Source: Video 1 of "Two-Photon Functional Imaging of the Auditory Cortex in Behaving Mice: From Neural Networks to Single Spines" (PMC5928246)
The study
The authors set up a protocol for two-photon calcium imaging in the primary auditory cortex (Au1) of awake, head-fixed mice (C57BL/6J males), with the head rotated about 70° under an upright objective. Water-restricted mice do a licking task: a 50 ms broadband noise is followed 100 ms later by a drop of water from a spout.

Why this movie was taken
It is part of the description of image stability and offline alignment. Left: infrared camera view of the mouse in the task. Middle: raw two-photon images of layer 2/3 neurons in Au1, synchronised with the left view. Right: the same images after frame-by-frame translation alignment (TurboReg). Grey level is calcium indicator fluorescence, brighter when calcium rises; the dye is probably Cal-520 AM, but the caption does not name it. Scale bar 20 µm. Imaging was generally at 40 Hz and the camera at 30 Hz; the time between movie frames is not stated, and no sound marker is described.

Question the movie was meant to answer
How much does the imaged field move while the mouse does the task, and how do the raw and aligned images differ?

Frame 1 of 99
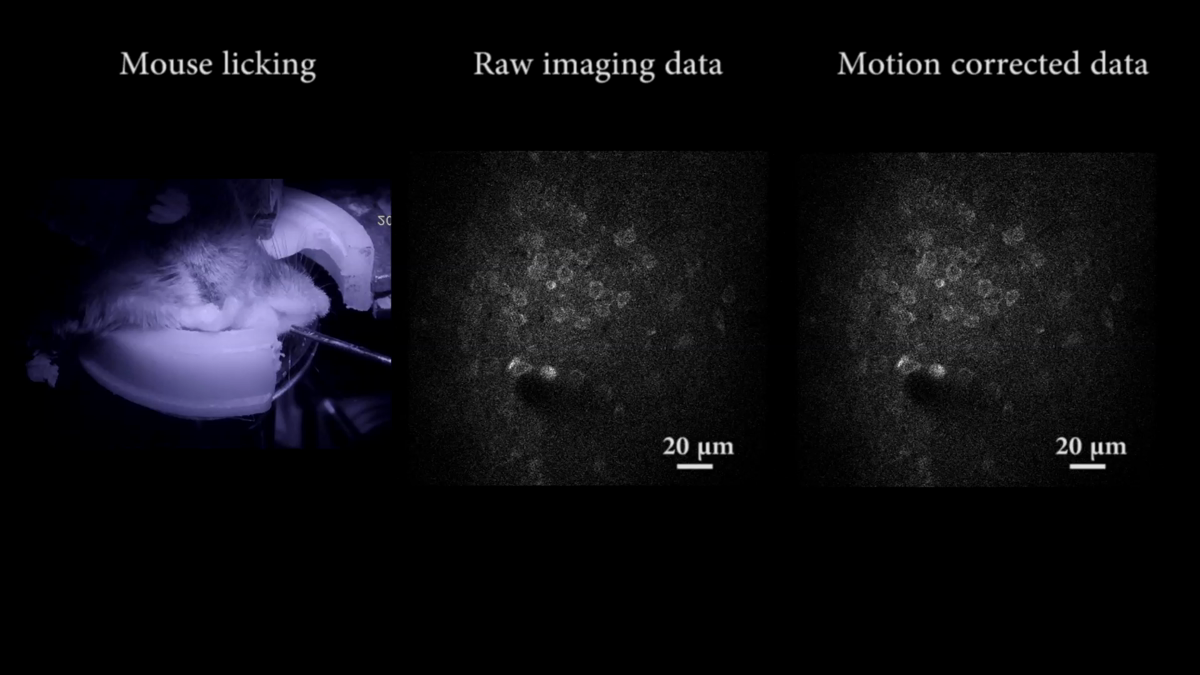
Layer 2/3 neurons of the primary auditory cortex are being watched through the indicator's calcium-dependent fluorescence in an awake mouse whose skull is fixed but whose jaw, tongue, paws and trunk can still move. When sound-driven input makes such a neuron spike, voltage-gated channels admit calcium and the soma brightens briefly; in this task a noise burst predicts water. Licking, known from other work to be driven by brainstem rhythm generators at several cycles per second in mice, works jaw and tongue muscles, and bracing or posture changes can shift the brain slightly within the skull. The experiment asks how far that displaces the cells, since a soma sliding out of its measuring region or focal plane can mimic a calcium change.

At the start the mouse sits quietly in its holder, forepaw at the rim and snout just above the spout, with no tongue clearly extended. Most somata are dim, many as faint rings, as expected if the indicator fills the cytoplasm more than the nucleus, and none can be called active from one frame. A dark gap, probably a blood vessel, is flanked by two brighter cells, perhaps glia or heavily loaded neurons. The raw and aligned fields show the same cell pattern, giving a reference for later movement.

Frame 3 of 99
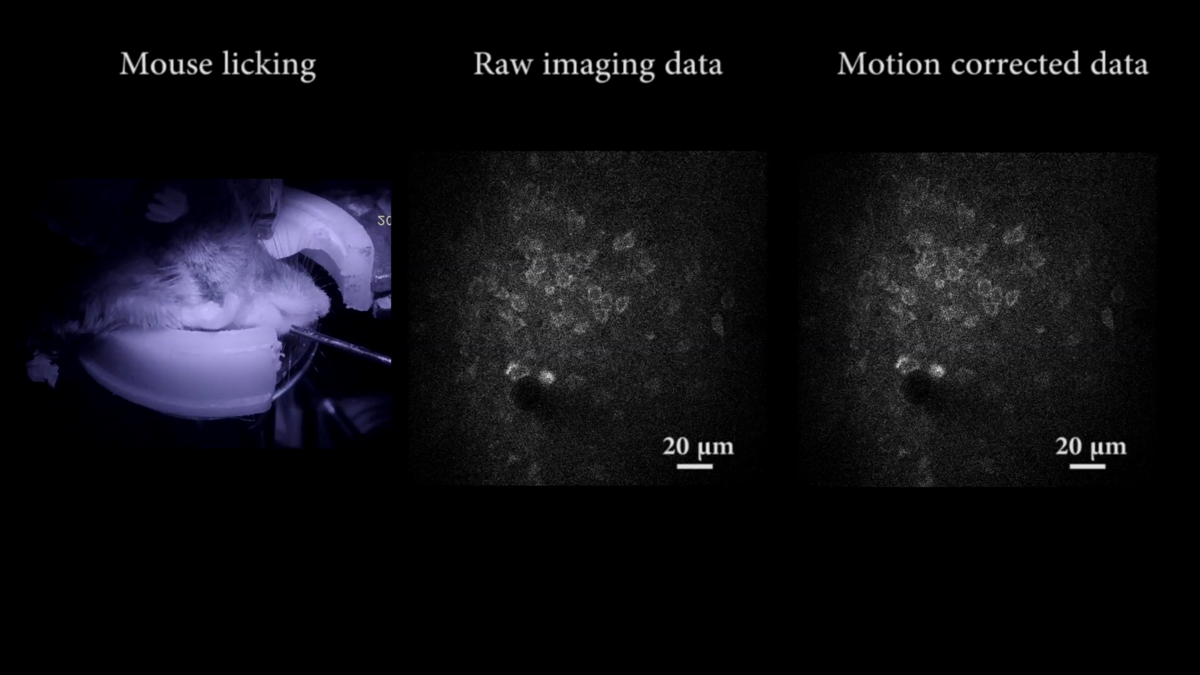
The cortex has shifted slightly beneath the objective while the mouse adjusts its jaw and forepaw near the spout, still with no clear tongue extension. In the raw images the bright pair beside the dark gap, the small bright soma and the irregular soma farther away all move the same way by about 3 µm, a fraction of a cell body; alignment puts them back almost where they began. This coherent shift fits movement of the brain in the skull, probably from bracing or jaw muscle activity, though the link to posture is only a guess.

The tissue has probably also moved in depth. Even after alignment, neighbouring rings have changed outline and the dark gap looks rounder, as if a different section through them were in focus. Calcium alone could not change these shapes, and in-plane translation cannot undo them. An elongated cell near the field's edge behaves differently: it brightens by about 40% within the same outline while the ring next to it stays constant. That is what calcium entry during spiking would look like, so at least one cell is probably active here.

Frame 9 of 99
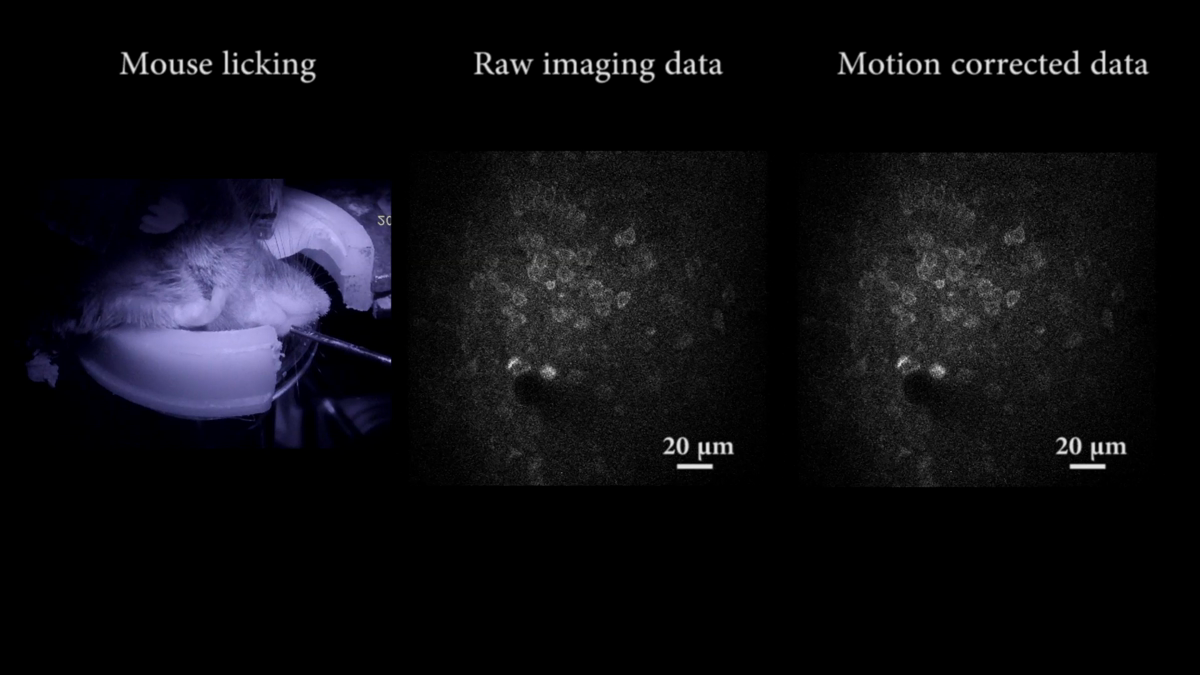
The brain rocks back and forth under the objective rather than drifting steadily. The bright pair beside the dark gap and the irregular soma farther away first move together one way by about 2 µm, then reverse and end about 5 µm from that turning point, roughly half a cell body. Because they move together, the tissue is being displaced as a whole. Alignment still holds the pair within about a micrometre of its earlier position.

The mouse's trunk fur and forelimb change shape late in the interval, with the snout near the spout and no tongue clearly visible. Shifting body weight may be pushing the brain, but the reversal begins before the clearest posture change, so breathing or jaw muscle activity remains possible.

Near the turning point two rings above the cluster's centre and a crisp ring at its far side come into focus, and they soften as the tissue returns, so depth changes together with the sideways swing. The elongated edge cell does something else: it brightens further to nearly twice its starting level, then fades gradually within an unchanged outline while the neighbouring ring stays steady. A quick rise with a slower decay confined to one cell fits a calcium transient, probably spontaneous or movement-related because no sound is marked.

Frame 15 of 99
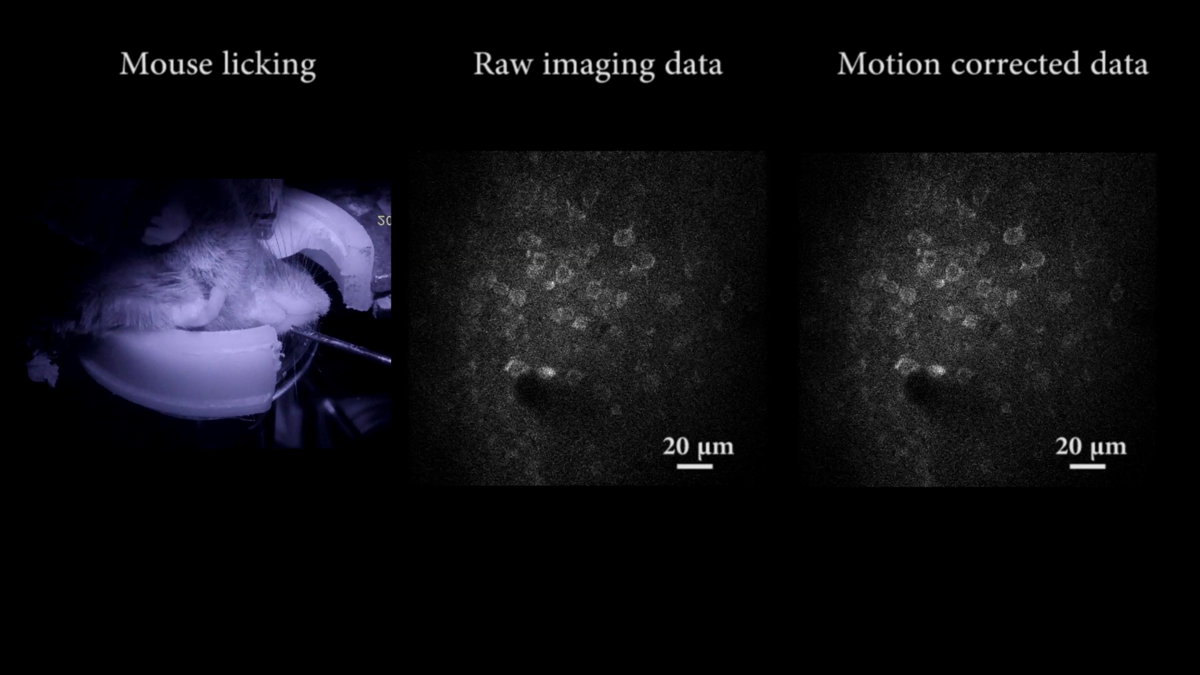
The cortex is now moving mainly in depth. The irregular soma and the bright pair beside the dark gap end within about 1 µm of where they were, even in the raw field, yet the cells around them have changed. The irregular soma becomes a rounder ring with a short process, its dim neighbour sharpens into a ring with a process of its own, and the compact small soma near the centre loses its outline. One member of the pair opens into a ring while the other looks flatter.

The change is back-and-forth: the dim neighbour emerges, recedes as the earlier pattern largely returns, then emerges again. Tissue rocking through the focal plane explains this better than calcium, which would brighten a cell without redrawing its outline. Translation alignment cannot bring back the lost section.

Midway, the mouse briefly draws its forelimb back and then returns it, with no clear tongue extension. Focus had already begun changing, so that movement is not the sole cause; breathing or jaw tension could contribute.

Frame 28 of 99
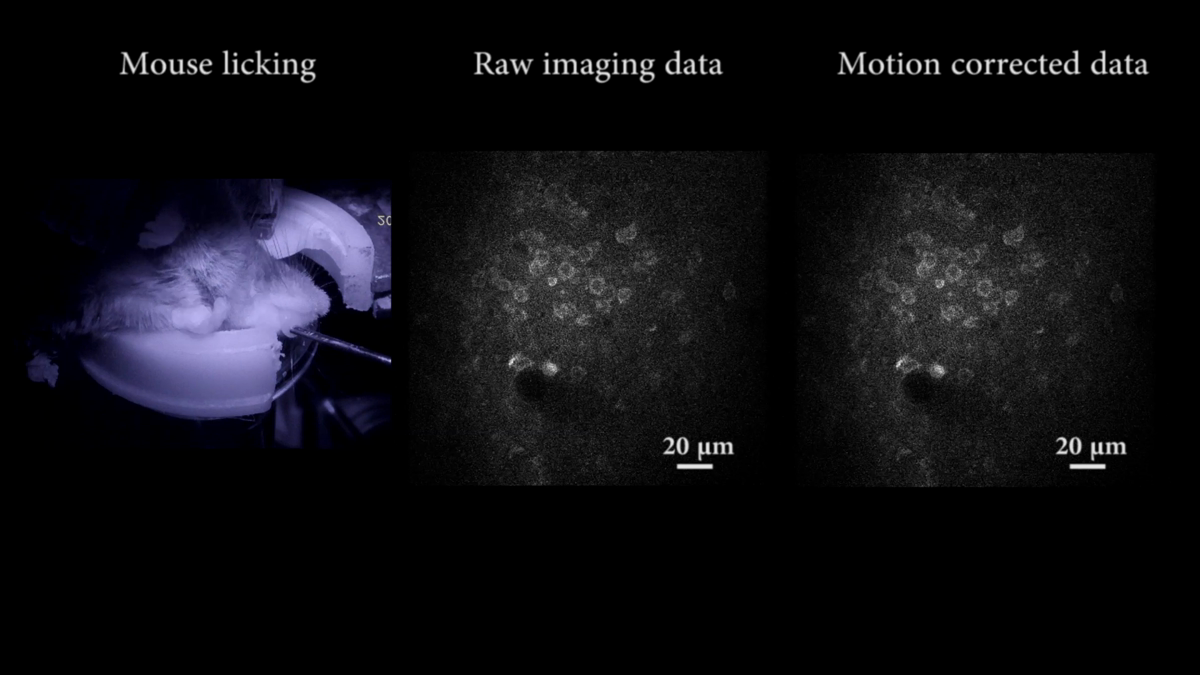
The cortex settles back into one focal section and stays near it while the mouse is still, then the mouse probably begins to lick. Early in the interval the irregular soma's dim neighbour fades, its own outline flattens again and the compact soma near the centre sharpens. These changes occur together and then largely persist, as expected if the tissue has returned in depth. A faint ring beside the dark gap still comes and goes, so small focal movements continue.

Only at the end does the jaw drop, with a pale protrusion, probably the tongue, reaching the spout as the forepaw moves down over the rim. Head and paw muscles seem to be recruited together. The raw bright pair has moved only about 2 µm since the interval began, and alignment holds it within about 1 µm, so this first mouth movement causes no obvious jump. No soma clearly brightens beyond refocusing, and without a sound marker the lick cannot be assigned to the noise cue.

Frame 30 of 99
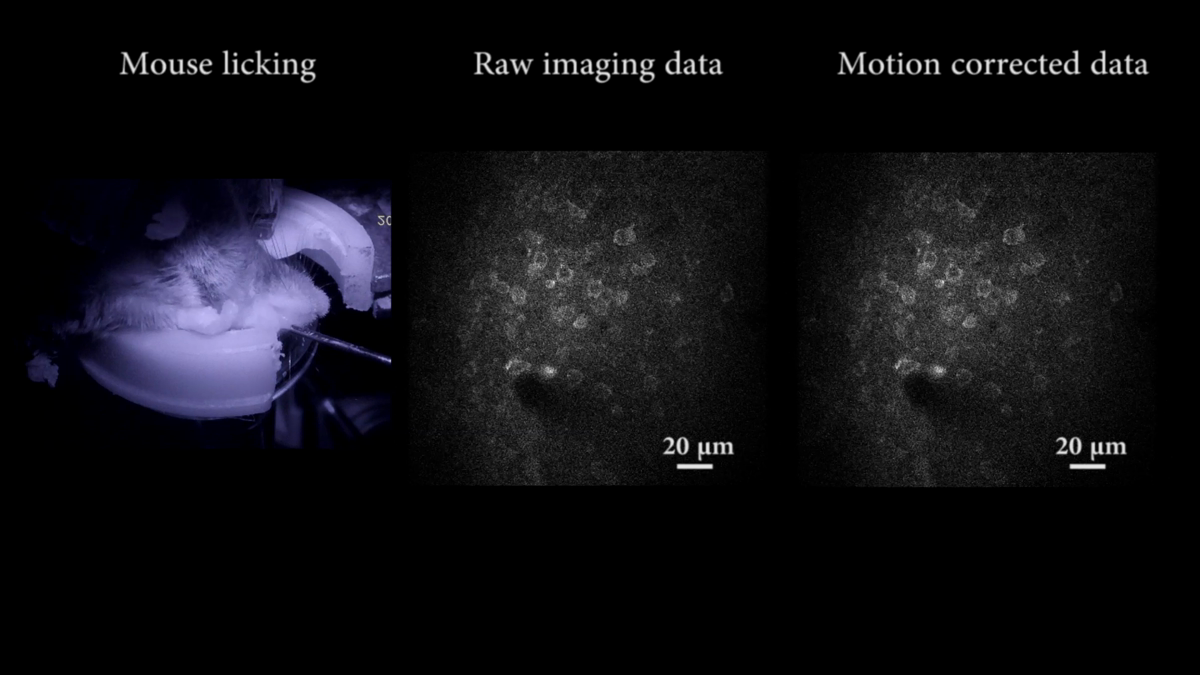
The cortex first holds still, then moves out of the focal section it had settled in, mainly in depth, just after the probable first lick. In the first step the raw cells do not move and the section stays essentially the same as the tongue withdraws. In the second the irregular soma opens into a rounder ring with a short process, its dim neighbour emerges and the compact central soma dims, much as in the earlier depth shift. The dark gap stretches into an oblique shape and faint rings appear along its flank, consistent with a slanted vessel cut at another level. The brain has probably returned along a similar path.

Sideways, the raw cells shift together by only about 2 µm, all in that second step, and alignment removes it. The mouth stays near the spout with no tongue showing, so the push lags the lick rather than coinciding with it. Jaw and forelimb effort could be responsible, though similar shifts occurred without licking.

One soma below the central cluster brightens and looks more filled. Calcium entry is possible, but it looked much the same in the earlier section of this kind and its neighbours' outlines change with it, so refocusing is likelier.

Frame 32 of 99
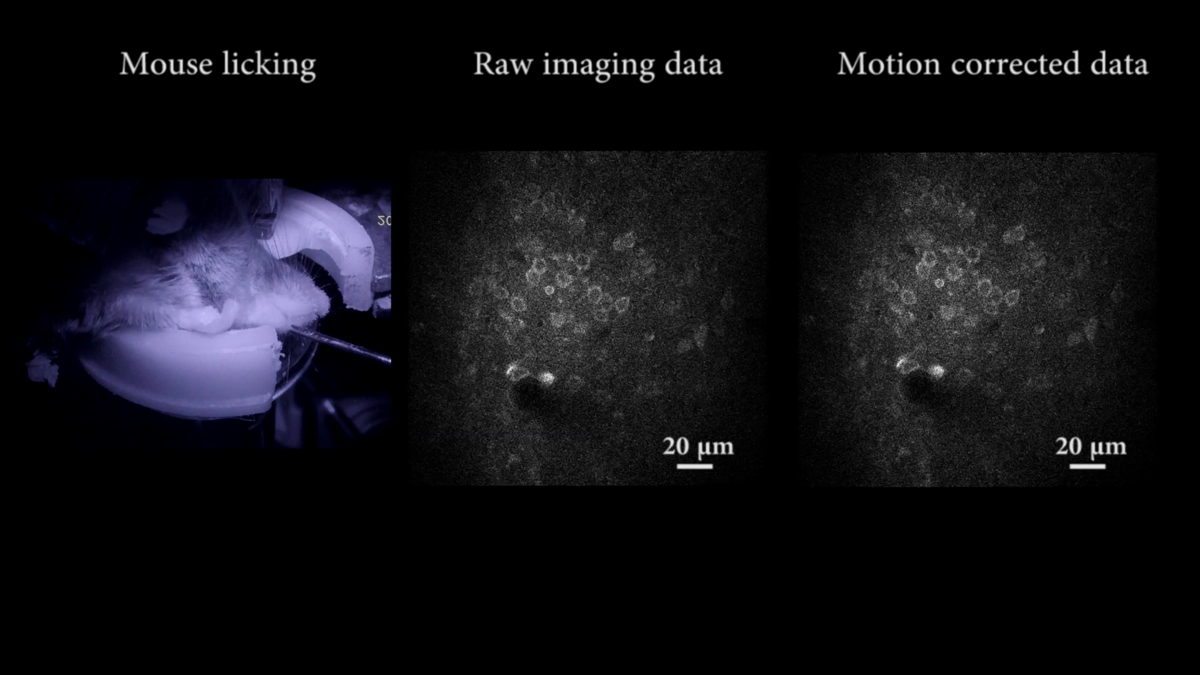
The cortex swings back through the focal section it held before the probable first lick and beyond it, in the same step as another probable lick. The jaw lowers and a pale protrusion, probably the tongue, covers the spout tip in the first step, then is withdrawn in the second. In that first step the irregular soma flattens, its dim neighbour fades, the compact central soma sharpens into a ring and the dark gap rounds up. The raw cells shift together by about 3-4 µm over both steps, which alignment reduces to within about 1 µm. Jaw and tongue effort may be rocking the brain, but two licks cannot establish that.

The soma below the central cluster loses its filled look as its neighbours are redrawn, which supports refocusing over calcium entry.

Toward the field's edge, two cells light up. The brighter rises by about 40% in the first step and has doubled by the second, when the centre changes little and sideways motion nearly stops; a third cell, nearer the vessel, brightens with them. A ring and a small cell close by change little, and a similar section in the opening frames showed the brighter cell dark, so a calcium rise from spiking is more likely than tilt. No sound is marked yet, so it may be spontaneous or linked to licking.

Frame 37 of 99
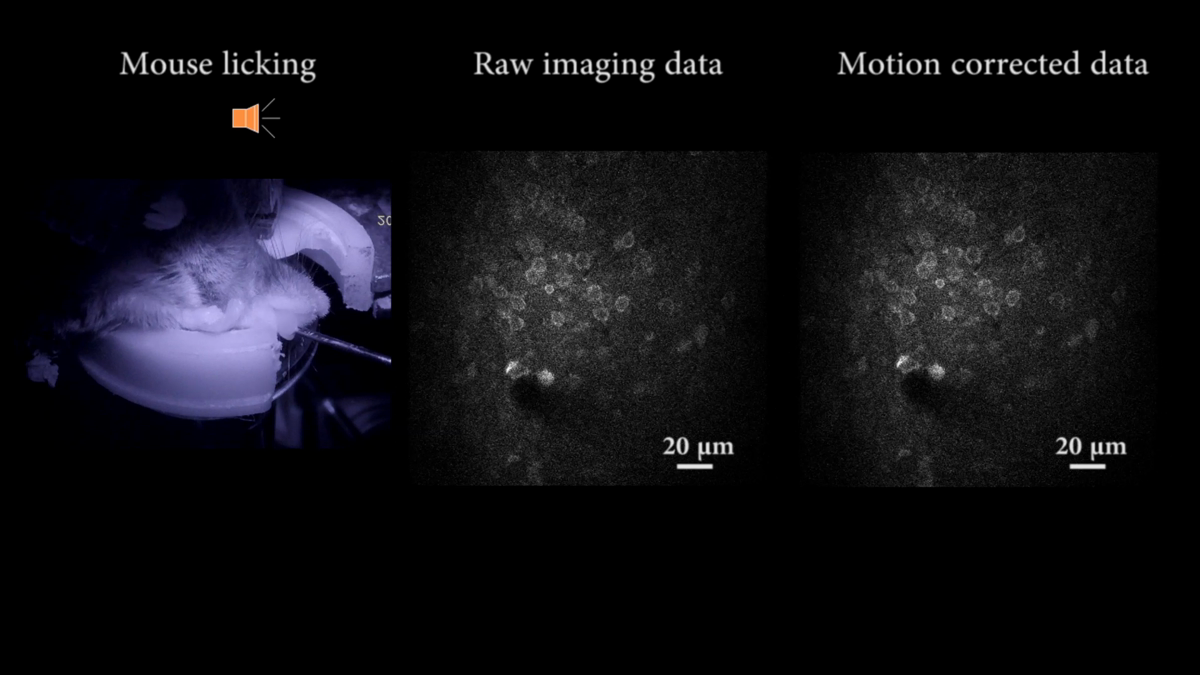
The mouse is now licking in a repeated cycle, and it starts before the noise marked in this interval. The jaw lowers and a pale protrusion, probably the tongue, reaches the spout in three alternating steps, withdrawing between them. This fits the rhythmic opening and closing expected from brainstem lick circuits, which in mice can pace tongue and jaw at about 7 Hz (PMC8563905), although sparse sampling could hide the true rate. The speaker symbol first appears during the third protrusion, so this noise cannot have triggered the earlier licks; they may be anticipatory or spontaneous.

The cortex is pushed about 3 µm farther sideways, held there for a few steps, then returns to where the interval began. Its focal section goes and partly comes back with it: the irregular soma narrows and two rings above the centre sharpen at the far point.

On top of this motion, some cells complete the rise of a calcium transient. The bright edge cell peaks early at over twice its resting level and is declining when the symbol comes on; the cell nearer the vessel follows a similar course, and the cluster as a whole brightens by a few percent at the same time. These peaks precede the marked noise, so they are not responses to it. They accompany the licking bout, though one coincidence cannot show that licking drives them.

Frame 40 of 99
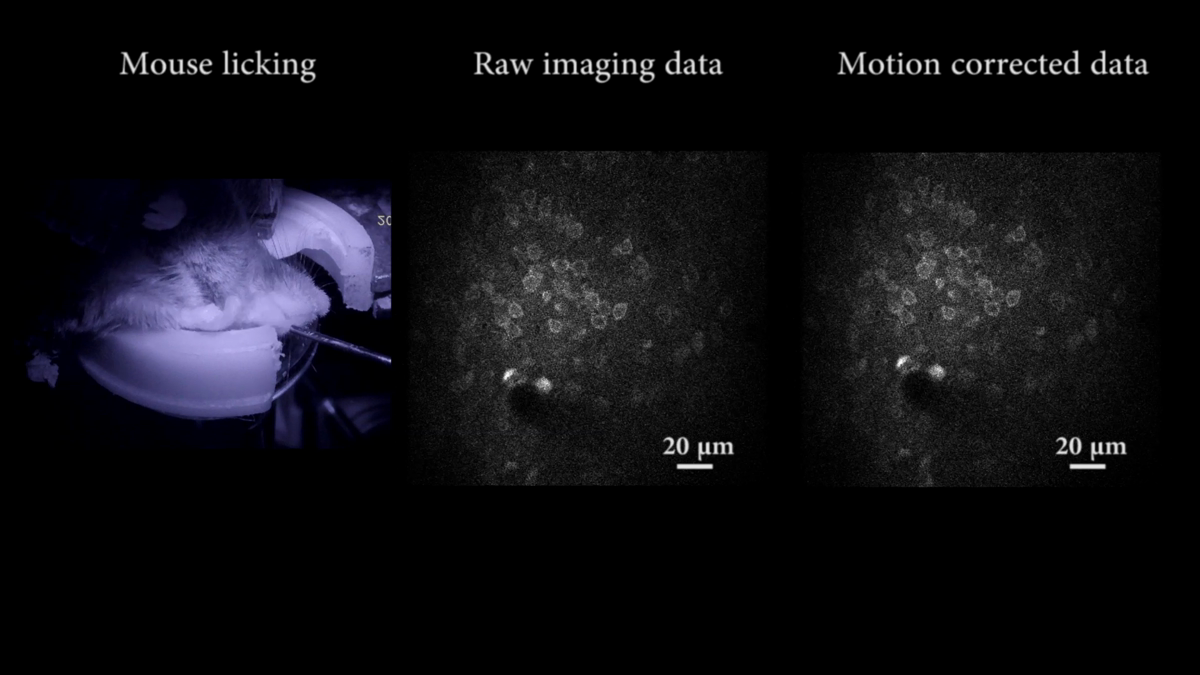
The mouse keeps its lick cycle going through the cue rather than restarting it. The tongue withdraws while the speaker symbol is on, protrudes again to the spout, then withdraws as the symbol disappears, continuing the alternation seen before the noise. The symbol therefore spans about one lick cycle. Mouse lick cycles are known to last over 100 ms, so it probably stays on longer than the 50 ms noise and cannot time a neural response precisely.

The cortex holds its sideways position through the first withdrawal, then moves about 2 µm with the next protrusion and 2-3 µm more in the same direction with the last withdrawal; alignment removes all of it. The push therefore builds across a lick rather than following each tongue stroke. The tissue also refocuses with the last steps, as the compact central soma loses its ring.

The edge cells that had brightened during the earlier licks keep fading gradually through the cue within unchanged outlines, as calcium being cleared would. The central cluster as a whole does not brighten during the symbol. Any response to this noise is thus too weak, too late or too mixed with refocusing to see here.

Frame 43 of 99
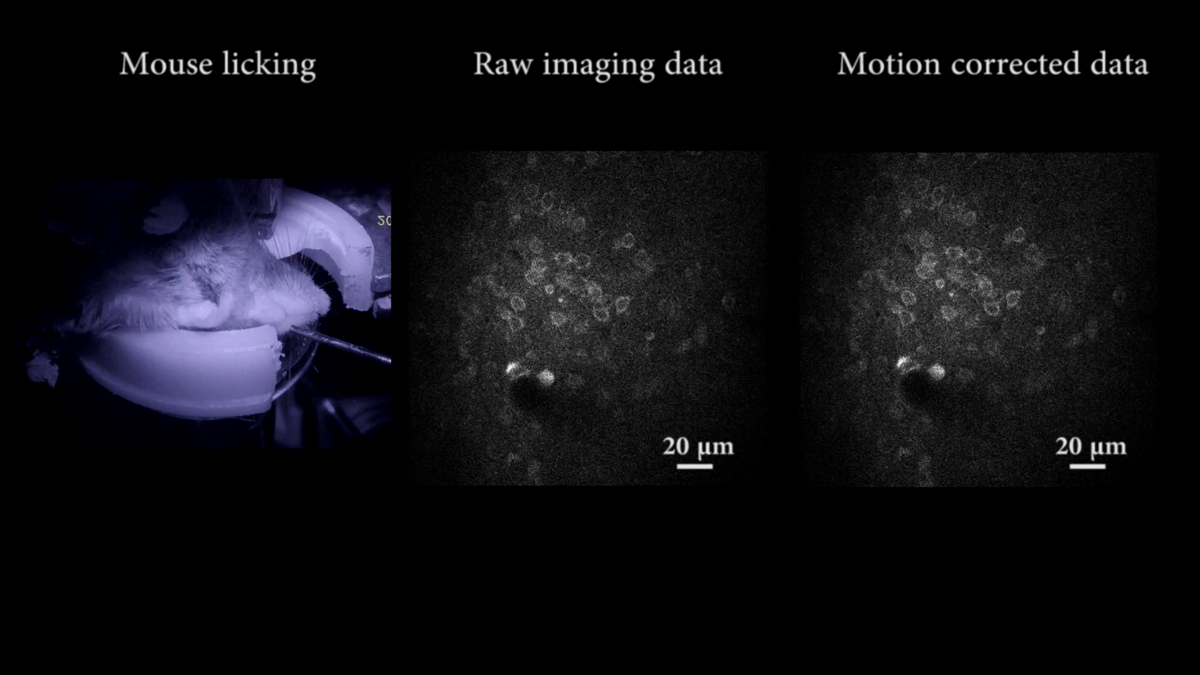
The mouse has stopped licking, and its brain lets go of the position it held during the licks. After the cue symbol disappears the raw field holds nearly still, slips about 2-3 µm farther out, then rebounds 6-7 µm the opposite way, over half a cell body and the largest single step so far. The bright pair beside the dark gap and the soma at the far side of the cluster travel together, so the cortex is moving as a whole; alignment brings the pair back to within about 1 µm. No tongue protrusion is seen and the mouth stays near the spout. The rebound could be recoil as jaw and neck effort ends, or a new brace by trunk or forelimbs; the frames do not separate these.

Depth changes too, though less than the sideways jump. One central soma resolves into two stacked profiles, the compact central soma becomes a small crisp ring, the diffuse spot beside it shrinks to a point, and a faint cell appears on the vessel's flank.

The bright edge cells continue their slow decay from the transient that began before the cue. No new brightening develops within fixed outlines after the noise, though weak calcium responses could still be hidden.

